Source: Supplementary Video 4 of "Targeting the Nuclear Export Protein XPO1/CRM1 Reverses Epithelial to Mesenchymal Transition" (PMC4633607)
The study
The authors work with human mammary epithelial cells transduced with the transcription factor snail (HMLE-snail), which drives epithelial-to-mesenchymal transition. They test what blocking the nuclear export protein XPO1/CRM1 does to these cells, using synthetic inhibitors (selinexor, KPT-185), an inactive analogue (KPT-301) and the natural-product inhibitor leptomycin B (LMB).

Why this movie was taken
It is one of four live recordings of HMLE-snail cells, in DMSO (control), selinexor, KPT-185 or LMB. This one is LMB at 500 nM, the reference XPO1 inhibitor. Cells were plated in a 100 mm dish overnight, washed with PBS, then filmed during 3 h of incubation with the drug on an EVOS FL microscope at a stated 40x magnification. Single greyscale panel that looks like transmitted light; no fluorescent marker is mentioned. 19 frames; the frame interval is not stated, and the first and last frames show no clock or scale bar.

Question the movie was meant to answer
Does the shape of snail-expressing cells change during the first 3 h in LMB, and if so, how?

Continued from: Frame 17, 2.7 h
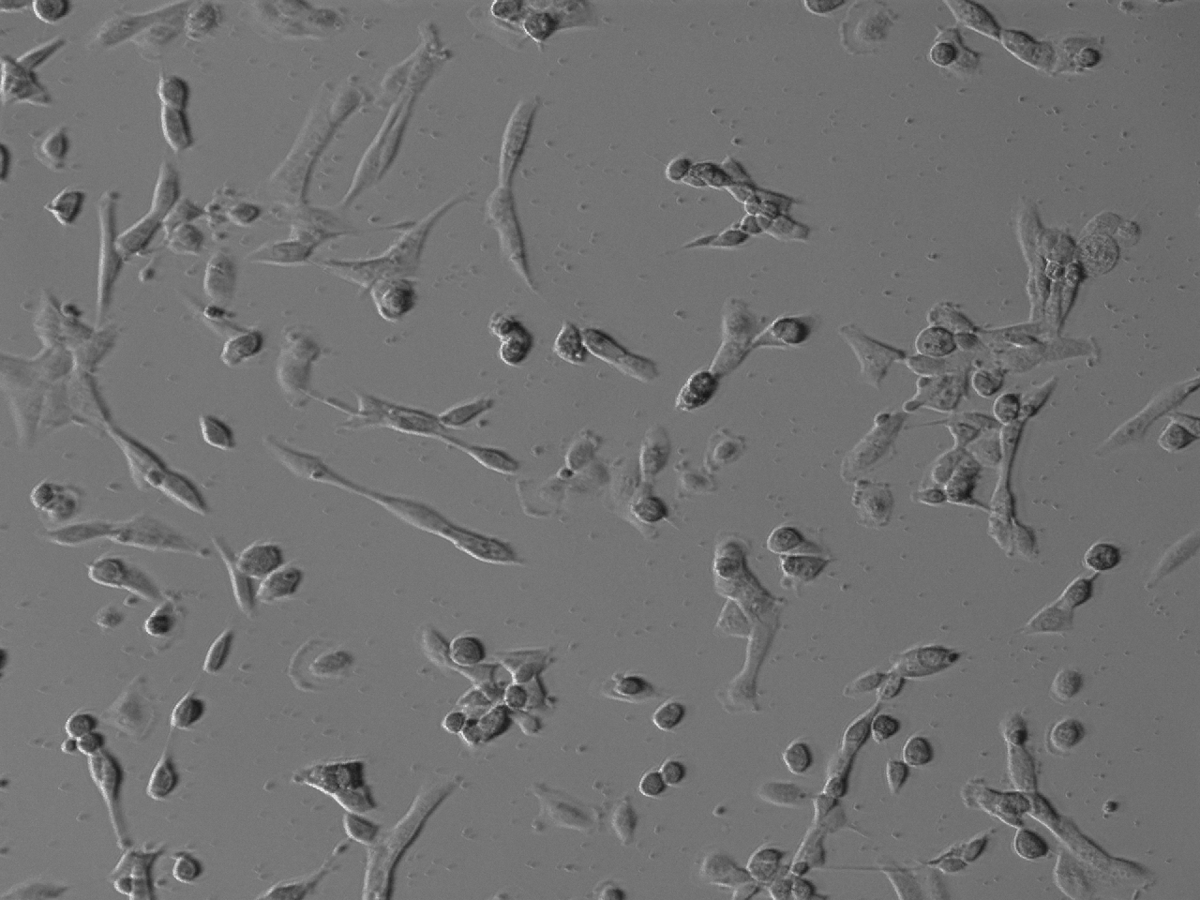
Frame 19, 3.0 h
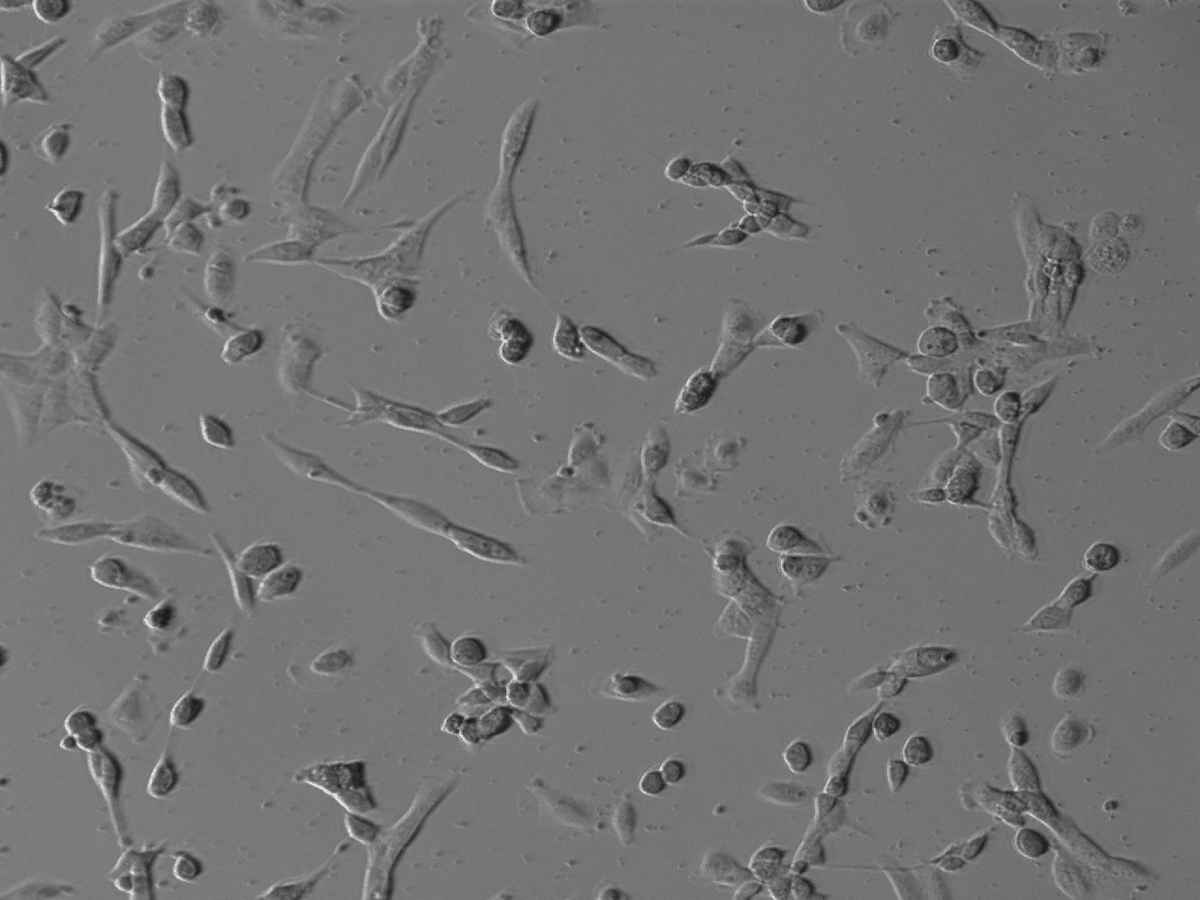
Re-spread cells now diverge: some polarise, others abruptly lose their spread edges. The dark cell near the centre flattened, then tapered into a spindle whose fine tip reaches toward the cluster below, and a flat cell near the lower edge narrowed into an elongated body. So these cells can still build a long axis under LMB. A very fine strand also shows again between the halves of the broken right-hand chain, either a new filopodium or a leftover retraction fibre coming into focus.

Most losses came late. The lower-left cell shed its broad skirt, and a flat cell within the right-hand cluster rounded up. Beside that cluster, a skirted cell that has been frilled and lobed on and off for much of the recording is now ringed with larger round lobes. At upper right, the granular cell drew back slightly from the cluster and its partner collapsed into small round bodies, so the contact was not firm. Local detachment with cortical blebbing fits best; early death or, for the single rounded cell, mitotic entry remain possible.

After 3 h, most long spindles persist, with no general epithelial conversion. The loss of reach is real but uneven. The DMSO-treated cells largely keep their network to the end of their recording, while those in selinexor and KPT-185 also fragment, which favours the inhibitors as the cause without proving XPO1 is the target.

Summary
Snail-driven mammary cells begin as spread spindles and fan-shaped cells joined in branching chains (0.0 h). Their shape reflects a balance of actin protrusion, actomyosin tension, grip on the dish and residual cell-cell contact; these forces are inferred, since nothing is labelled. By 0.2–0.3 h tension dominates: many cells round up, broad lamellae disappear and the network breaks into strings and knots, often with neighbours still attached. From about 0.7 to 1.7 h some compact cells ruffle, flatten and spread thin skirts, while weak links keep failing. By 2.2 h a taut process in the lower-right chain has snapped and recoiled. Some re-spread cells then gain corners or a new long axis (2.7–3.0 h), whereas others shed their skirts or become lobed. Spindles that survived the early burst mostly persist, and the area covered by cells stays nearly level from 0.5 h on. LMB is known to block XPO1 by binding its cargo groove (PMC7221118), but no step linking that to shape is visible.

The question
Yes for shape, partly for cause. Comparing 0.0 with 0.3 h shows the main response, in which many spread or spindly cells become compact, lose processes and separate into smaller groups. Frames from 1.2 to 3.0 h show partial re-spreading, renewed elongation in a few cells and continuing local retraction. The population ends more fragmented and less spread than it began, but mixed, with no general conversion to a cobblestone epithelium. In the DMSO recording, after the same wash, most cells keep their spindles and network; in selinexor and KPT-185 the early rounding and fragmentation recur. Washing alone is therefore a poor explanation and an inhibitor effect is likely. It is one field per condition, the DMSO file has fewer frames, and LMB may have come in another solvent, such as the ethanol used elsewhere (PMC9943065). All three are thiol-reactive, so XPO1 itself is not proven as the target; filming the inactive analogue KPT-301 would help. Rounding and compact clusters alone do not show reversal of EMT: in normal mammary epithelium LMB raised epithelial and mesenchymal features together by 24 h (PMC9943065).

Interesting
First, neighbouring cells respond very differently: the long central chain and the star-shaped left-hand cluster stay extended while others round up. This could reflect differences in adhesion strength, snail level or cell-cycle stage. The difference is clear, its cause a guess. Live snail and paxillin reporters, with a cell-cycle marker, could test it.

Second, contacts between cells often outlast grip on the dish, giving knots at 0.3 h that remain at 3.0 h. Residual cadherins, perhaps N-cadherin, could hold them, although entanglement is possible. I am fairly confident of the pattern, not the molecule. Cadherin staining, calcium chelation and blocking antibodies would help.

Third, the cell at the tip of the right-hand chain is rough at 1.2 h, gathers into a few larger lobes at 1.7 h, is rough again at 2.2 h, and is smooth and round from 2.5 h to the end. Reversible cortical blebbing is likely, with mitotic rounding or early death less certain. Faster imaging of actin and membrane, a ROCK inhibitor, and annexin V and DNA dyes, in LMB and DMSO, would separate these.

